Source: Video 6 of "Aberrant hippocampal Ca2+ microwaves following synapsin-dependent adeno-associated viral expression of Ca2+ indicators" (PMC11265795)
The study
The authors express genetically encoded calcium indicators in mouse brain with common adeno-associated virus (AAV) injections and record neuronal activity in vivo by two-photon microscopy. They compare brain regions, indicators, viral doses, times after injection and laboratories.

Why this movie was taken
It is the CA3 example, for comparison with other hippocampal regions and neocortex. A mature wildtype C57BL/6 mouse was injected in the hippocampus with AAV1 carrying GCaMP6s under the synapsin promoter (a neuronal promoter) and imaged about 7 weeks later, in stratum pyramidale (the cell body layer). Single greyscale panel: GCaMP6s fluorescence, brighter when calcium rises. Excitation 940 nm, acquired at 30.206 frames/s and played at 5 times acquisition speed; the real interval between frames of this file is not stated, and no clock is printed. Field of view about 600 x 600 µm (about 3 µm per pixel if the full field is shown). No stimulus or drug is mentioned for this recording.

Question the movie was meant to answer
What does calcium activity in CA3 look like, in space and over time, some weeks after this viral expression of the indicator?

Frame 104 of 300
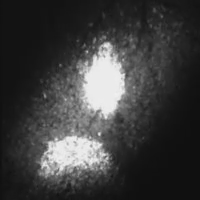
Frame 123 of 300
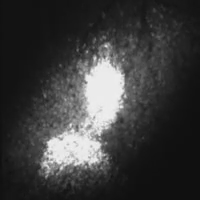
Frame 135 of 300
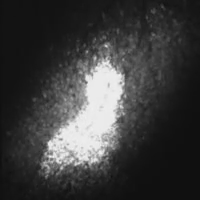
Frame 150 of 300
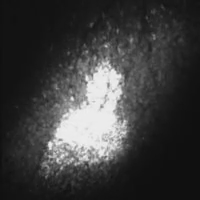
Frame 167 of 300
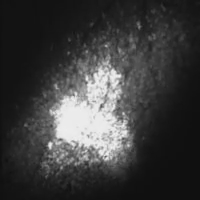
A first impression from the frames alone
Two offset waves seem to annihilate only where they overlap; the free part of each carries on past the other. Seen: the fronts are laterally offset when they meet (frames 112-123) and overlap only over a narrow bridge. Afterwards two branches emerge. The lobe on the hazy neuropil side moves up toward the scattered-cell margin, the lower wave's original heading. A weaker patchy branch on the opposite flank moves down beside the old lower wave (clearest at frames 163-180), the upper wave's original heading. The notes treat these as a fused band turning and a stalling sideways creep. Inference: one rule may explain both, with head-on segments blocked by each other's recovering tissue and non-overlapping segments continuing into fresh tissue. Established: waves in excitable media generally annihilate where they collide. If this holds, no special turning mechanism is needed.

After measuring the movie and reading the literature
Two offset calcium waves meet, then branch sideways
In one meeting of two slow calcium waves in mouse CA3, the used tissue does not fire again and two branches leave the meeting point, but both fronts had slowed beforehand and the branches head obliquely, so the waves do not simply carry on past each other, and similar pauses occur in waves that meet nothing.

Three things stand against a strong claim. There is one collision, in one animal, and none in the five other movies. A uniform excitable-sheet simulation does not reproduce the pause and restart seen at contact. And pauses at least as deep appear in 6 of 6 boxes around waves that touch nothing.

What is seen is still clear. Two slow calcium waves approach side by side in CA3, one travelling down and one up. They join through a narrow bridge at frame 118-119. Two branches leave: a saturated lobe up and left, and a patchier one down and right. Tissue already used by the lower wave is not re-excited; it only fades. So the first reader saw the branching correctly, and annihilation in the overlap is a reasonable inference, though not tested.

The phrase that the free part of each wave carries on past the other is too strong. The lower wave's free edge slowed from 0.57 to 0.00 px/frame before moving again at 0.72 (baseline-subtracted: 0.50, 0.21, 0.61). The upper wave's right flank advanced 3 px in frames 112-126, then 26 px by frame 141. Headings rotate from about 102 to 125-140 degrees on the left and from about -77 to between -20 and -34 on the right. Distance from the bridge orders onset better than distance from either parent (0.92 and 0.95), although these predictors overlap.

I first took the pause and restart to be caused by contact. The control does not support that. Video 1 and Video 2 waves progress in fits and starts, a lone wave curves, and the lobe itself later changes course. At one threshold the deepest dip on the left falls at frame 154, well after contact. The remaining hint is that both flanks speed up soon after joining, on the left tending outwards from the bridge.

I therefore favour ordinary annihilation of the overlap and spread into the two unused corners of patchy tissue (about 50%), with a purely substrate-set route as main rival (about 30%). The model makes such branches without any turning rule, sideways or straight on according to excitability, so the reader's wider point survives in part.

The paper does not analyse contact between waves; its speeds come from manual tracking. Colliding cortical waves are known. What is left is one descriptive example. Raw recordings with several meetings, scored against pauses of lone waves, would decide.

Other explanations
1. Local substrate or recovery sets route and pauses, and contact is incidental even to the branching (about 30%). FOR: deep pauses in 6 of 6 no-contact wave boxes; Video 2 wave curves from rightward to upward; the main lobe moves left to about frame 201 and then up and right with no second collision; a Video 1 patch slows and its top jumps from y=149 to 132 between frames 155 and 160 while 25 px from the other wave. AGAINST: both flanks speed up within about 10 frames of each other just after joining, on the left tending outwards.
2. Contact itself revives failing fronts (about 10%). FOR: that timing and order. AGAINST: pauses are not specific to contact, the left dip at threshold 140 is deepest at frame 154, and the simulation shows no revival; n=1.
3. The reader's literal version, free segments carrying on in their old headings (about 7%). FOR: branches are contiguous with their parents, the lobe correlates with the lower front at 0.83, and the simulation at b=0.15 does this. AGAINST: slowing to near zero and rotation of about 25-40 degrees (lobe) and about 50 degrees (right).
4. Clipping, thresholding or out-of-focus light makes the pattern (about 3%). FOR: bright areas are clipped and dip depth varies with threshold (0.15-0.68). AGAINST: headings hold over absolute, baseline-subtracted and half-rise thresholds.

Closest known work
Nearest opened: PMC8490437 (passages), colliding waves in mouse somatosensory cortex with suppressive nonlinear interaction. Same: waves from two places meet in neural tissue. Differs: fast, sensory-evoked, voltage dye plus model. Source PMC11265795 (opened): the same waves, no wave-wave contact analysed. PMC4256014 (opened at passages): retinal-wave reaction-diffusion model; refractory tissue shapes boundaries, collisions mentioned only as excluded from speed analysis. Abstracts only, not opened: PMC2098868 (retinal waves, activity-dependent refractory periods), PMC13686894 (cardiac open and closed wavefronts), PMC4639791 (pulse collisions usually annihilate). Left as new: one descriptive example in AAV-induced hippocampal microwaves, of a kind expected from general knowledge.

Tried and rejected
My earlier emphasis on a contact-triggered restart: weakened by the no-contact control and by paired versus lone simulation. Uniform growth from both fronts: R2 0.45 (lobe) and 0.41 (right), against 0.78 and 0.80 from the bridge. Steepest-descent tracing: endpoints in the bridge, the lower front or the side of the old upper wave, not decisive. First simulation series (b 0.02-0.085): too excitable, rounded waves that fill the sheet. Baseline-subtracted tracking of the upper wave's bottom edge failed because its baseline was already bright. Phase correlation at frames 150-250 follows the waves, not drift. Search for replicate collisions: none clear.

